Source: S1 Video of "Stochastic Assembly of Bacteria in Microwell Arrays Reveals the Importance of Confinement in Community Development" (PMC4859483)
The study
The authors etch arrays of round wells of different diameters (nominal depth 20 µm) into silicon, seed bacteria into them, peel off a parylene mask to remove cells outside the wells, and follow the populations by fluorescence microscopy.

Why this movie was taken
It is part of the check on the seeding and sealing steps, before the growth experiments. Pseudomonas aeruginosa PA-01 expressing GFP (green; brighter areas generally mean more cells) was seeded into wells, which were then covered with an agar-coated coverslip. One field holds two well sizes, 160 µm and 80 µm in diameter; by relative size, the large wells at left are 160 µm and the smaller ones at right are 80 µm. Epifluorescence, 10X objective, real-time playback; the printed clock runs from 0.264 to 9.063 s, about 0.13 s per frame over 71 frames. No scale bar; the well diameters give the scale.

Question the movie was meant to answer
After sealing, where are the bacteria relative to the wells, and do they move or stay still over several seconds?

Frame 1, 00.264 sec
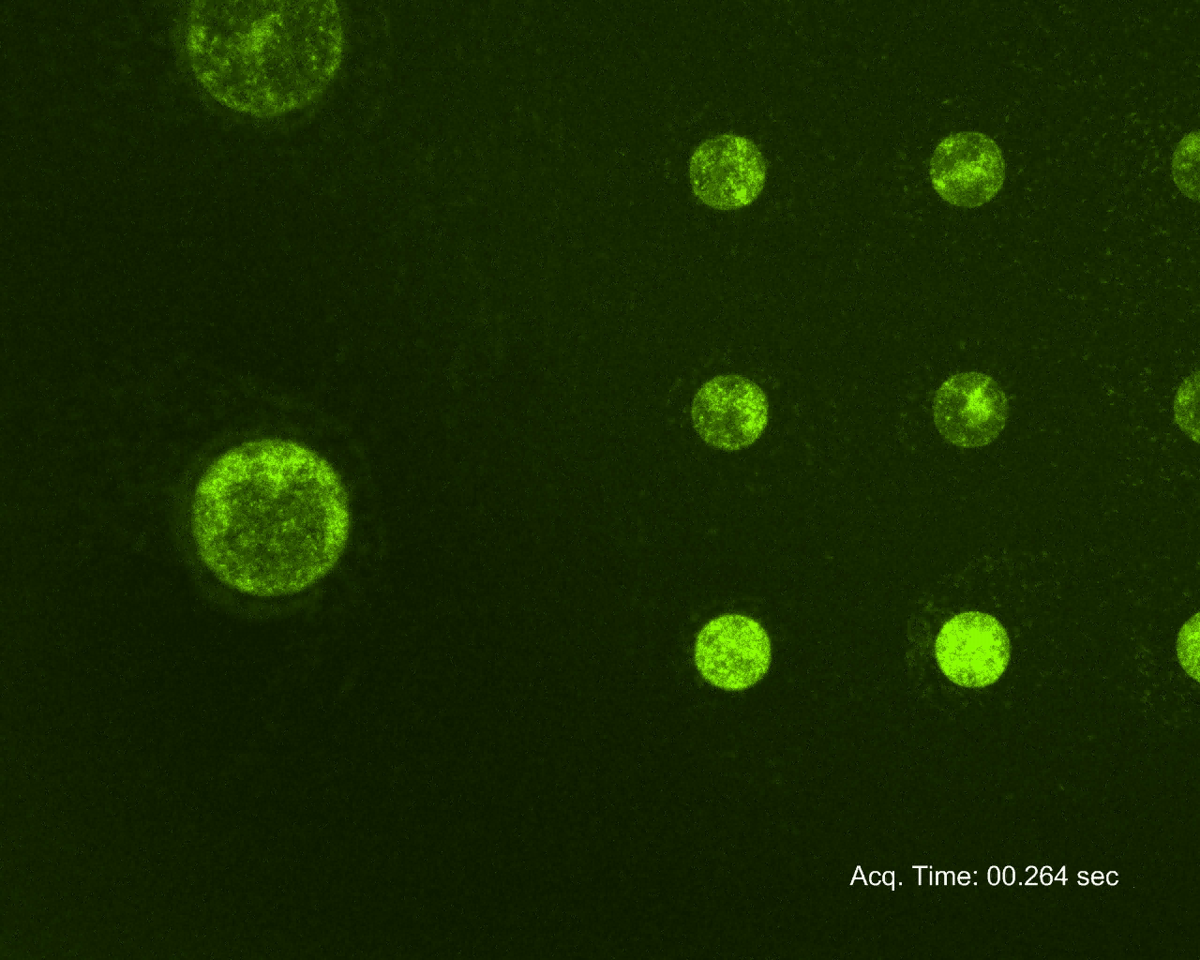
Each well holds a small population of Pseudomonas aeruginosa, rod-shaped cells a micrometre or two long that fill themselves with GFP, so brightness roughly reports how many cells lie stacked through the well's depth. The silicon walls confine them sideways, and the agar lid closes the top while supplying water and letting small solutes diffuse through. In liquid, this species is known to swim with a single polar flagellum at tens of micrometres per second (PAO1 averages about 24 µm/s in bulk and 39 µm/s within 5 µm of a wall, PMC7820011), fast enough to cross an 80 µm well in a few seconds; on surfaces it can attach, or crawl far more slowly with type IV pili. Several seconds of filming can therefore separate swimmers from stuck cells, and show whether the seal holds them.

Nearly all the signal lies inside the sealed wells, with sharp edges at the walls; the clock counts filming time, so how long ago sealing happened is unknown. Loading is uneven: the lowest row of 80 µm wells is packed, while those above hold fewer cells gathered into patches. The complete 160 µm well is denser around its periphery than at its centre. Faint specks between wells, mostly around the right-hand columns, are probably cells left after mask peeling or displaced during sealing. One frame cannot show whether any cell is moving.

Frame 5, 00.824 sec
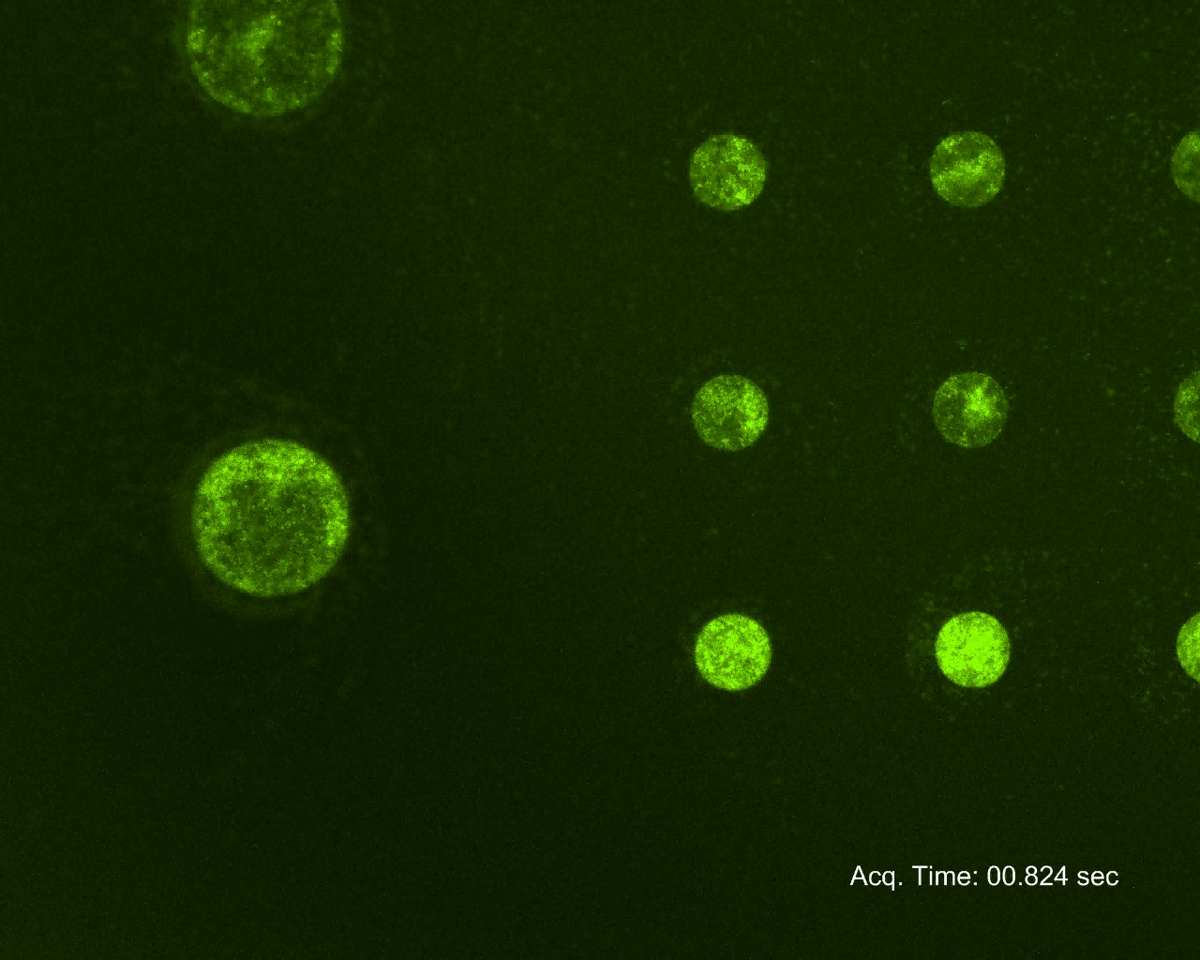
Over this first half second the populations keep their large-scale arrangement while the fine grain inside them changes. The patch in the middle-row 80 µm well, the band in the well above it, and the dense periphery of the 160 µm well all persist, yet the bright specks within several wells, clearest in the sparser 80 µm ones, do not keep the same pattern. Cells shifting or turning over short distances would do this, though camera noise adds flicker at nearly single-cell size, so motility is likely but not yet proven.

A cell swimming straight at about 40 µm/s would cover some 20 µm in this time, roughly a quarter of a small well. If most cells in the patches swam that way, the patches should start to blur; their persistence suggests that many are attached, clumped or hemmed in by neighbours. No cells visibly stream across the walls, so the seal appears to hold so far.

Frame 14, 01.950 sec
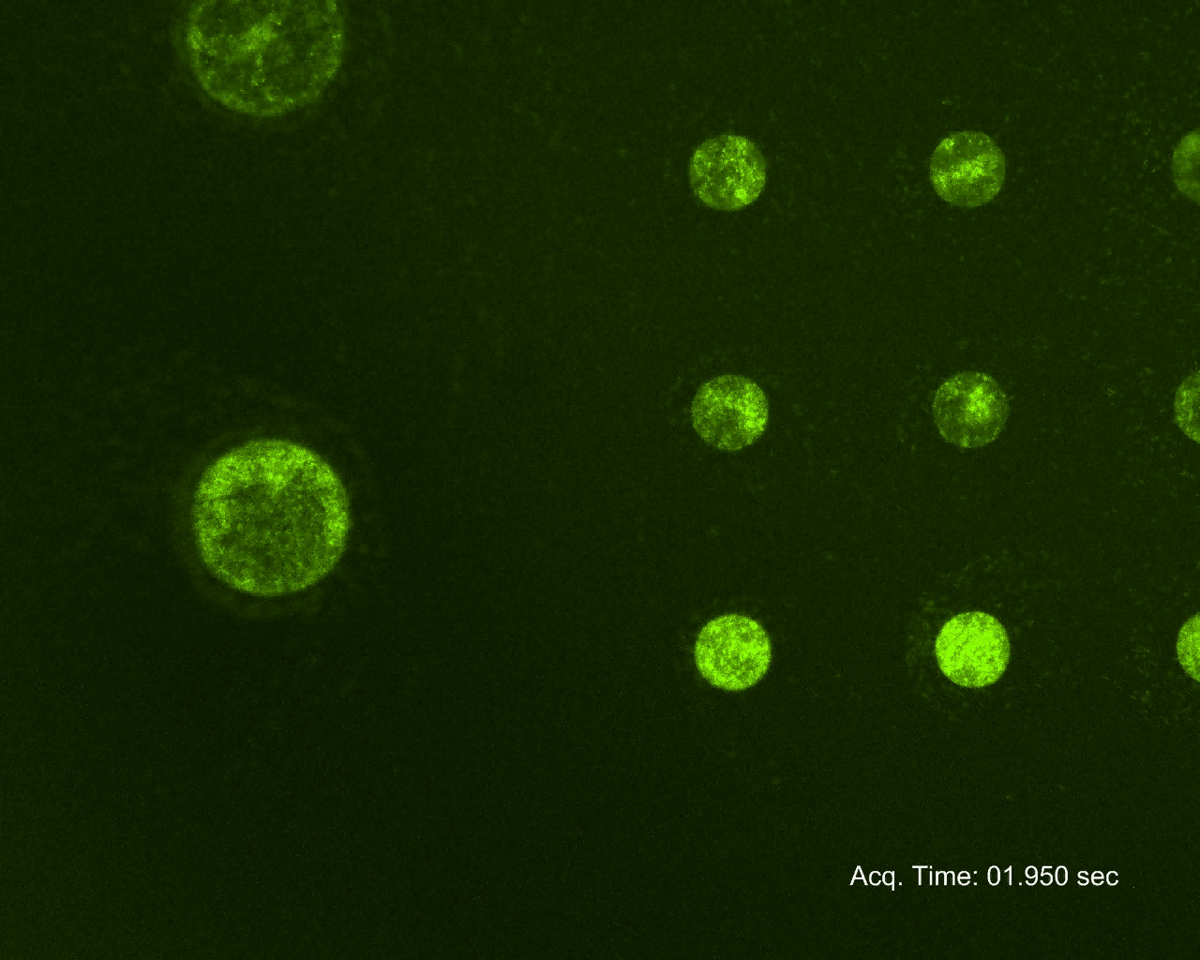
The bacteria inside the wells are still rearranging locally while each population as a whole stays put. In the packed lower-row 80 µm wells, small darker gaps between cells appear in different places from moment to moment. In the sparser wells above, the bright grains regroup within patches that keep their position, and the band in the upper well looks narrower. Growth cannot explain this, since division takes tens of minutes. Active swimming or jostling is more likely, though noise still prevents following single cells.

About 1.7 s have now passed since the first frame, enough for a straight swimmer at 40 µm/s to cross most of a small well, yet the patches and the 160 µm well's dense periphery survive. Besides attachment, frequent reversals and collisions, known in crowded P. aeruginosa, could keep net displacement small. The faint cells ringing the wells show no clear travel and the walls still bound the signal, so there is no visible leakage.

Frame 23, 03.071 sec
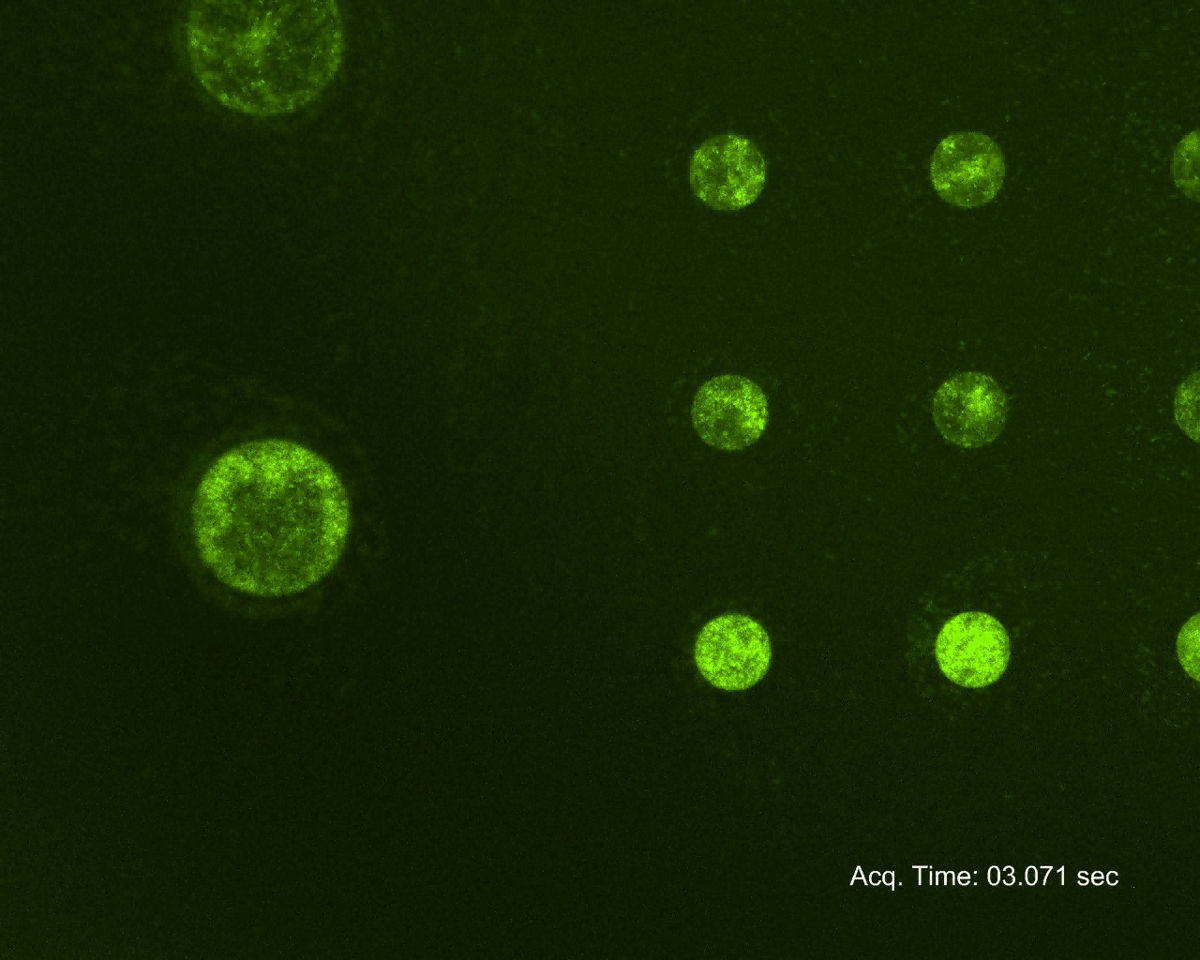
The bacteria keep reshuffling locally inside the wells without moving as a population. In the sparser 80 µm wells the bright grains form new patterns within the same patches, and in the packed lower-row wells the gaps between cells shift again. The narrowing of the upper well's band noted earlier did not continue; the band looks more diffuse now, so it was probably a fluctuation.

The way the grain changes argues for real movement. Camera noise is independent from frame to frame, so it would make close and distant moments differ equally; instead, groupings about 10 µm across inside the wells change a little in a tenth of a second and more over a whole second. The stray cells outside make a partial comparison: isolated specks, and the faint arc around the packed lower well, stay in place, so they are probably stuck to the silicon or pinned under the agar. They are much dimmer, however, and cannot by themselves rule out noise in the brighter wells. Brownian motion would shift a free, non-swimming cell only about a micrometre in this interval, so it could add to the shimmer alongside swimming. No cells visibly cross a wall.

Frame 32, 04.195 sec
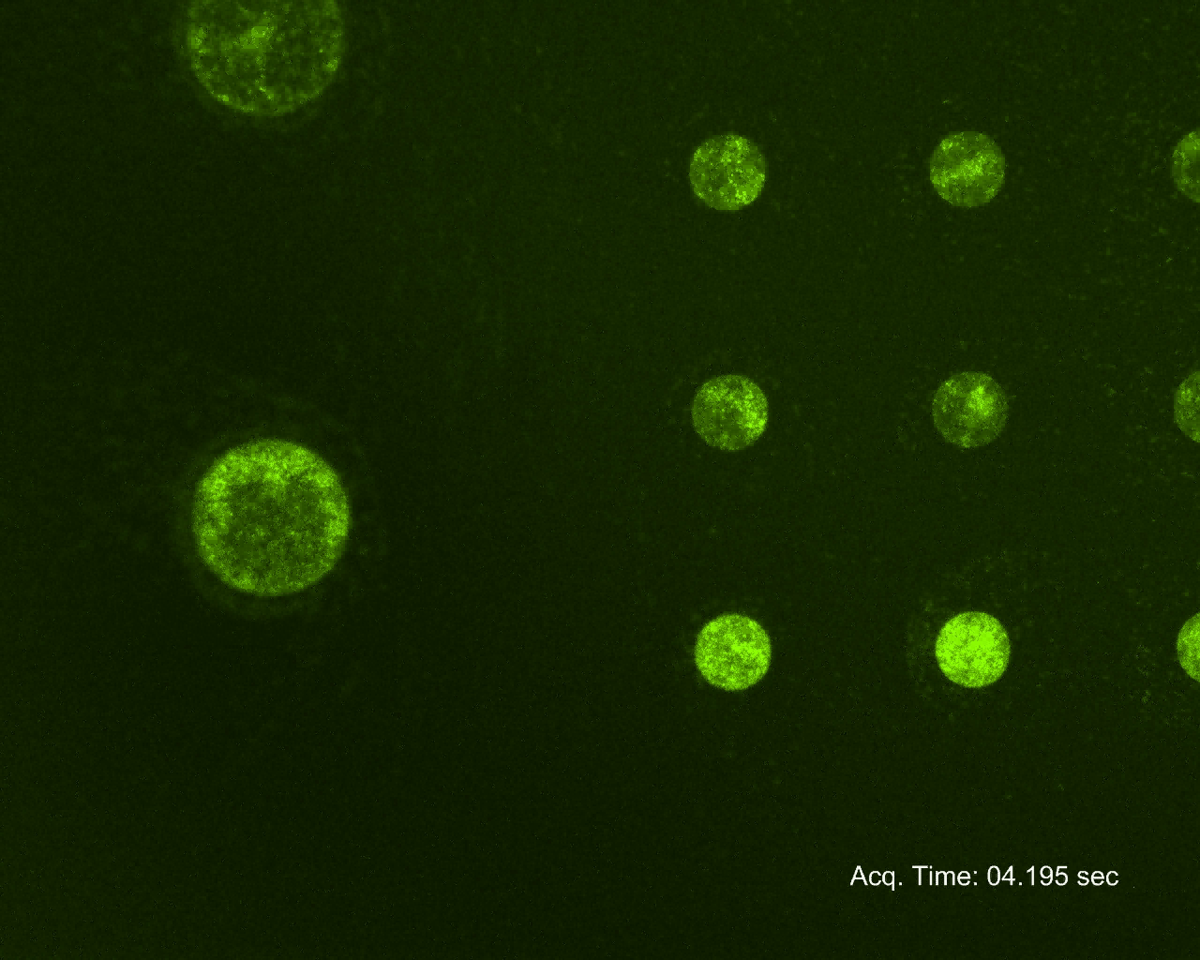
The bacteria continue to shuffle within populations that mostly hold their place, and the speed of the shuffling narrows its cause. The finest grain, close to single-cell size, changes between successive frames, but camera noise would do that too. Groupings about 10 µm across are more telling: in the left packed 80 µm well they lose most of their pattern over roughly half a second to a second. Brownian motion, at about 0.4 µm²/s for a free cell of this size, would need several seconds. In the thin centre of the 160 µm well the texture turns over as if cells spread at about 10 µm²/s, some 25 times faster. Swimming or active jostling therefore fits far better than diffusion or noise.

That left packed well also changes on a larger scale, as a denser streak has built up from its middle toward one side. Elsewhere, nearly 4 s in, when a straight 40 µm/s swimmer could have crossed a small well about twice, the middle-row patch, the upper well's band and the 160 µm well's denser periphery all remain. Probably attached or crowded cells hold these patterns while a mobile fraction moves among them. The stray cells outside still hold position, and no cells visibly cross the walls.

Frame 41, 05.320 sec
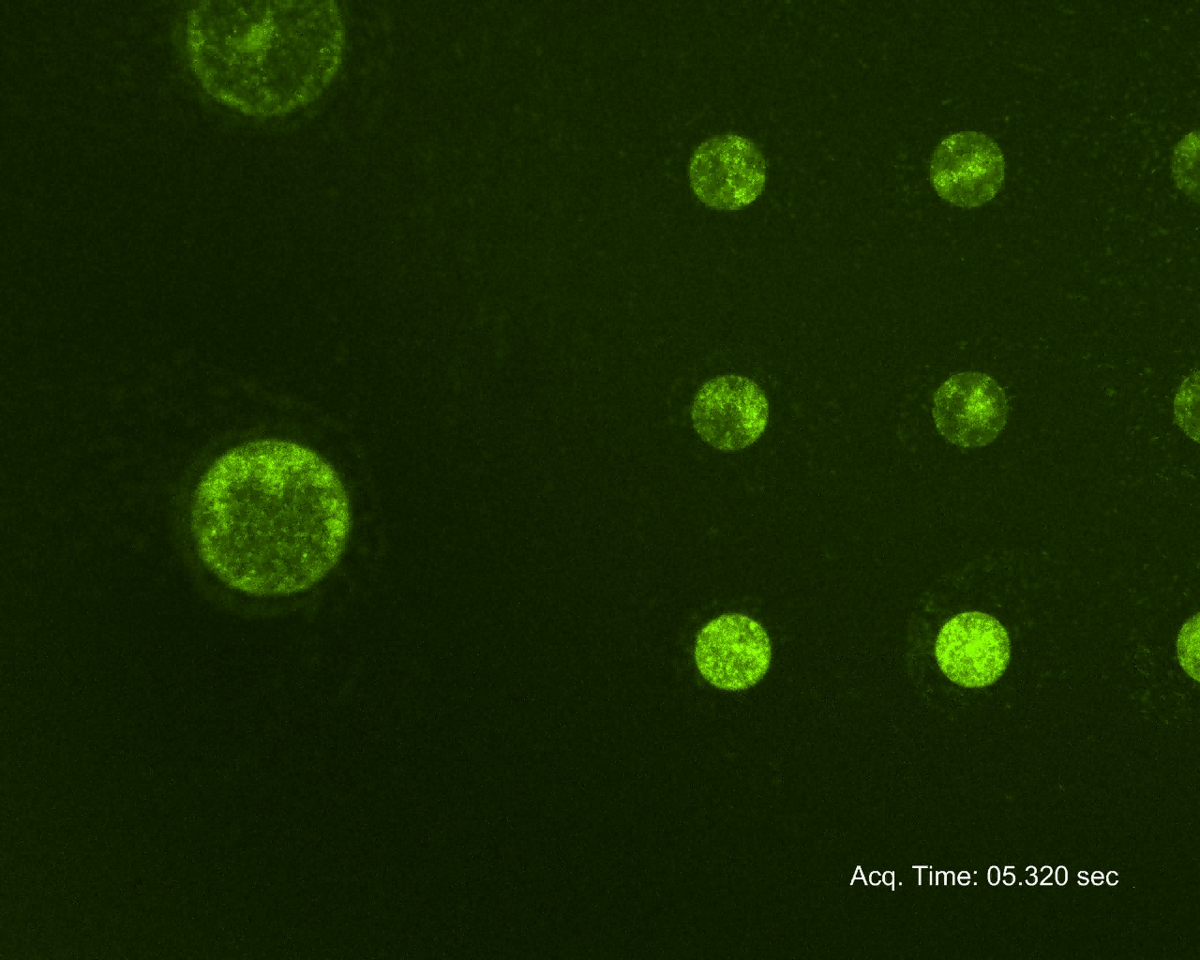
The bacteria keep shuffling locally, while each well's outline holds and most keep their density pattern. The patch in the middle-row 80 µm well looks more compact, then more spread, within a few tenths of a second, but its centre shifts by only a few micrometres and stays in the same part of the well.

The 160 µm well offers a further clue. Swimming bacteria are known to accumulate along walls, which could sustain a dense periphery without attachment. Thin brighter margins do run along parts of the wall in the partly visible 160 µm well and in some sparser 80 µm wells, and wall-gathering swimmers, attached cells or light scattered at the etched edge could each make them. In the complete 160 µm well, though, the dense zone is tens of micrometres wide in places and uneven around the wall. Wall-hugging swimmers would usually form a thinner, more even layer, so uneven seeding, preserved by attached or crowded cells, is more likely.

Every well has dimmed by about 10 to 14% since the start, and the stray cells outside, which remain in place, have dimmed by a similar amount. A loss shared by open and enclosed cells is probably GFP bleaching under the excitation light, not cells leaving, so over about 5 s there is still no sign of escape.

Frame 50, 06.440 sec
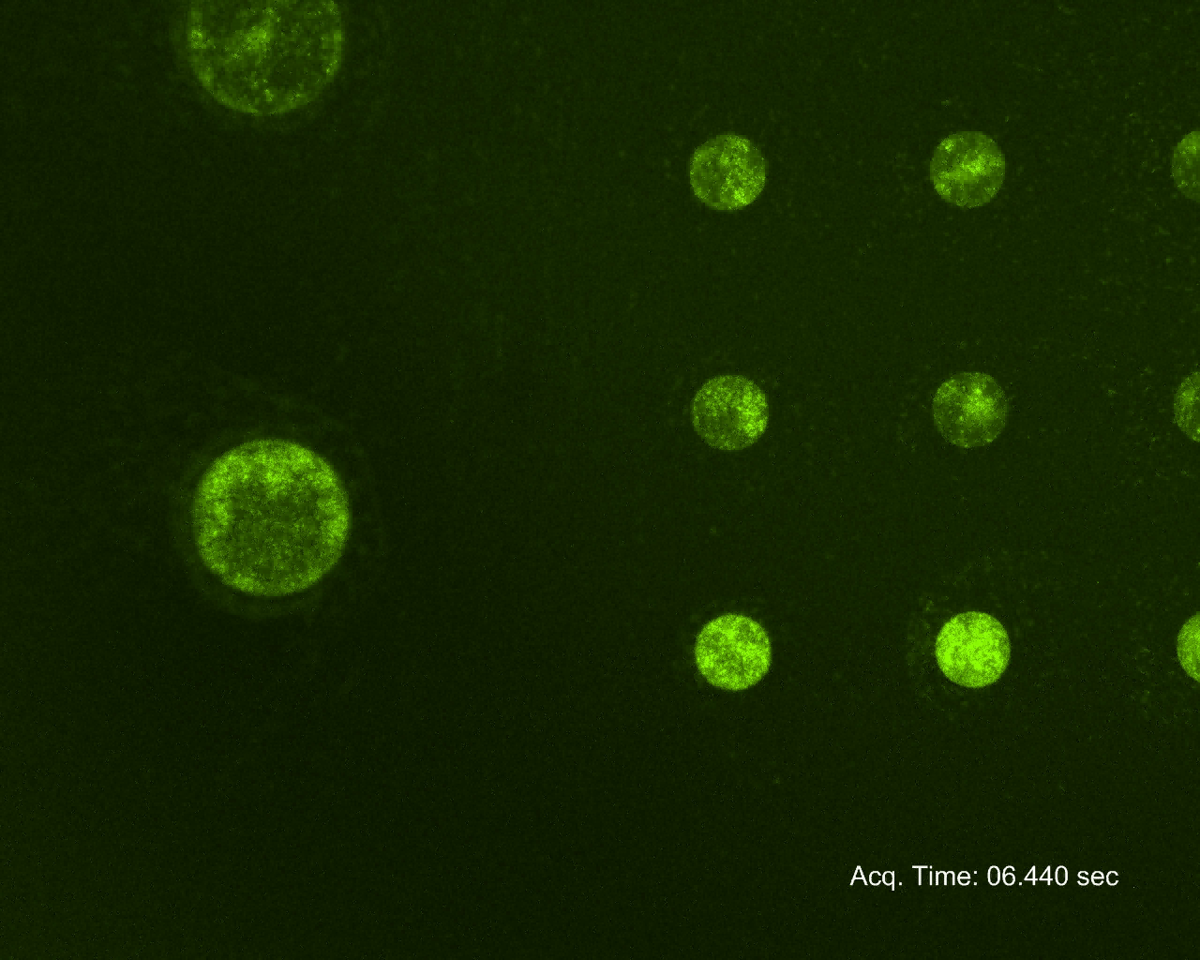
The bacteria keep up the same confined, local reshuffling, with no new behaviour over this second. In the 160 µm well the border between the dense outer zone and the sparse centre changes shape slightly, and the centre looks a little smoother now, but neither change is clearly larger than the flicker between moments.

That sparse centre is still informative: it keeps a little under 60% of the periphery's brightness, as at the start, although its own texture turns over in a second or two. Its cells therefore seem to be mobile, yet the crowded periphery does not spill into it. Spreading at about 10 µm²/s would carry a cell only some 15 µm in 6 s, so the short, frequently reversed runs implied by that figure would leave the centre unfilled for now. The excess cells at the periphery are probably attached or hemmed in as well. Dense swimming bacteria can also form collective swirls, as planktonic Enterobacter does in wells of similar diameter (PMC8112864), but no lasting stream or rotation appears here, so largely uncoordinated motion fits better.

The stray cells beside the packed lower-row well remain in place, and no cells visibly cross a wall.

